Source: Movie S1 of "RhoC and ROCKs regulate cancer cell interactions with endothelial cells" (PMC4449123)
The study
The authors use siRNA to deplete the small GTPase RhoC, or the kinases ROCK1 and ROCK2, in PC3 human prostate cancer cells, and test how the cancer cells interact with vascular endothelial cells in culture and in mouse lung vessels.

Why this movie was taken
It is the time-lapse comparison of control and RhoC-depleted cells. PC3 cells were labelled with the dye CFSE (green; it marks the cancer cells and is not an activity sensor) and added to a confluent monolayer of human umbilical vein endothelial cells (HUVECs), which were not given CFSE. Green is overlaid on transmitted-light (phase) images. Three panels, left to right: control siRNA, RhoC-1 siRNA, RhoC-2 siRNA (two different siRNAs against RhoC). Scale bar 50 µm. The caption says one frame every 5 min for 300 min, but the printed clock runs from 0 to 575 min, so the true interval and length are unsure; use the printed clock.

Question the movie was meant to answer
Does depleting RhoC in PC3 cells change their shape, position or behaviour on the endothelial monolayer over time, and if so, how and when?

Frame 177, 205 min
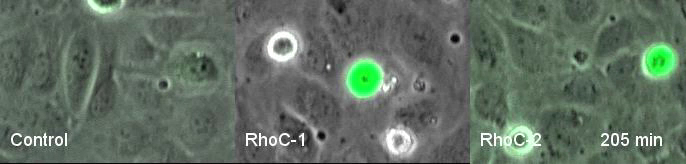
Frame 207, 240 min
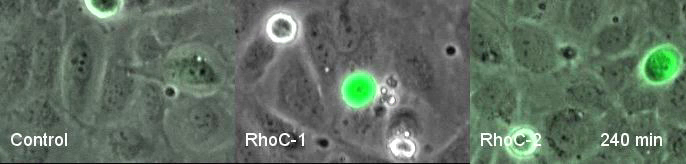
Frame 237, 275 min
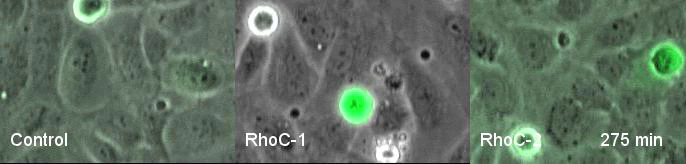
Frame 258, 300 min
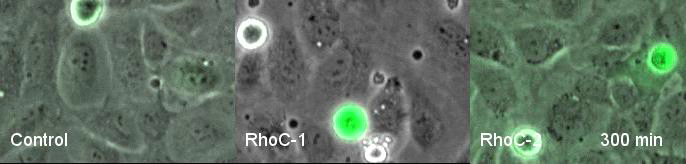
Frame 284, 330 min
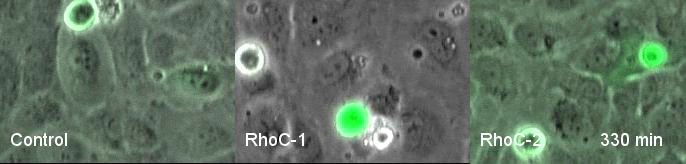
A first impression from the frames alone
Brief enlargement, then a smaller round body plus a flat CFSE-positive partner: possible division or uneven spreading rather than simple late flattening. Seen: the cell is round at 230 min, larger, oval and unevenly textured at 240 min, then round again and progressively smaller, while a faint flat CFSE-positive area appears next to it from about 245 min and grows. Established: CFSE is shared between daughters at division, and a PC3 cell can extend a sheet before its body sinks. Inference: the sequence fits a lamella fed by the body, but also a division in which one daughter spreads and the other stays round. If it was a division, RhoC loss left one product able to spread and the other not, which changes the 'delayed spreading' reading. No cleavage furrow is visible and unrecorded time probably falls nearby, so this is open.

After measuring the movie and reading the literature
Late two-step cell spreading, probably not a division
One RhoC-depleted cancer cell briefly swelled and dimmed, put out a thin sheet while most of it rounded up again, and about 280 clock minutes later the round part merged into the sheet, leaving one flat cell, which looks more like slow stepwise spreading than a division.

What cannot be decided comes first: no nuclear or membrane marker exists, so whether the round part and the flat part are one cell or two is inferred from shape and timing in a single cell (1 of 1).

The sequence itself is real. All 5-min states are present (116). Between 235 and 245 min the body loses all its saturated green pixels and its phase-dark disk widens from 13.4 to 16.0 um, while flat green appears that was barely detectable up to 230 min. The neighbouring round cell does not dim and focus does not shift lastingly. The panel edge clips the body from 240 to 285 min and exaggerates the dip.

What follows favours one cell. No furrow is seen. Over the next 200 clock-min the round part shrinks gradually (r=-0.92) and the sheet widens (r=0.69). At 515-540 min the round body merges into the sheet, nucleolus-like dots appear at that spot, and one polygonal outline remains without an internal border.

Several measurements go the other way. The sheet gains only about 29% of the green that the body loses, and body plus sheet falls. Measured green drops a further 38% at the end. The body's area falls to about what a halved volume would give. A few granules at the sheet's edge could be part of a nucleus. The ROCK2-1 cell in S2, flattening as one cell, loses about 75% of its measured green, so dye sums cannot decide for either side.

Two comparisons help, one event each. That ROCK2-1 cell swells and mottles without dividing. In the Control panel, a round cell at 395-425 min becomes a small bright body and a darker flattening partner separated by a lasting bright line. By shape that is a division with unequal spreading, and it happens without RhoC depletion.

My reading is late two-step spreading by one cell (about 0.75), with division at about 0.15. Cause is untested.

The paper already shows this cell. Figure 1D puts an intercalation asterisk on the sheet at 240' and 300' beside the round bright body, although Methods require a cell that is not round and no longer phase-bright. The passages read describe protrusion then spreading but not the pause or later merging. Figure panels match movie clock times about 1.6-fold later. PMC4266671 and PMC4183660 report tumour cells flattening into monolayers, the former after protrusions. What is left is how one half-spread cell is scored.

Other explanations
(1) Division, one daughter spread and one round, about 0.15. For: halved body size; green not fully passed to the sheet; a division-like event in the Control panel does leave one round and one flattening product. Against: no furrow or border seen in sampled states; gradual loss; one final outline. A furrow along the viewing axis, or a round daughter that later slid under or over its sister, is not excluded.
(2) Failed cytokinesis or a binucleate cell, about 0.04: nuclei cannot be counted.
(3) A second PC3 cell or a dye-loaded endothelial cell under the round cell, about 0.05. Against: no sheet signal up to 230 min; it appears as the body dims. No endothelial marker exists, and panel-wide green rises slowly (bg 0 to about 36), so dye leak or display gain does occur.
(4) Display, focus or clipping as the full explanation, about 0.01. Clipping exaggerates the dip, but the phase images and later sheet are independent.

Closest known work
PMC4449123 (source, opened): same cell, marked as intercalated; the steps are not described.
PMC4266671 (opened in passages), nearest other paper: uveal melanoma cells extend protrusions through a junction opening, then the cell expands and flattens. Same order; different cells, no RhoC depletion, no long pause with a round body in the passages read.
PMC4183660 (opened in passages): breast cancer cells incorporate from round to flat in HUVEC monolayers, with timing of spreading; no paused body or division in the passages read.
PMC3382600 (not opened; search summary only): asymmetric division under confinement.
Left as new: only the long pause with a round body beside the sheet, in 1 cell.

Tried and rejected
Summed CFSE as a test of division or of feeding: body green saturates, the body is clipped at 240-285 min, the sheet recovers only about 29% of the body's loss at 300-505 min, and the ROCK2-1 cell flattening alone loses about 75%. Summed green of the Control event (about 30,000 before, 30,000-37,000 to 480 min, then rising to 46,000 and falling) could not be split between products. Nuclear counting is not decisive at this resolution. Half-max area at 255-275 min and after 525 min is unreliable because the threshold falls into the sheet.

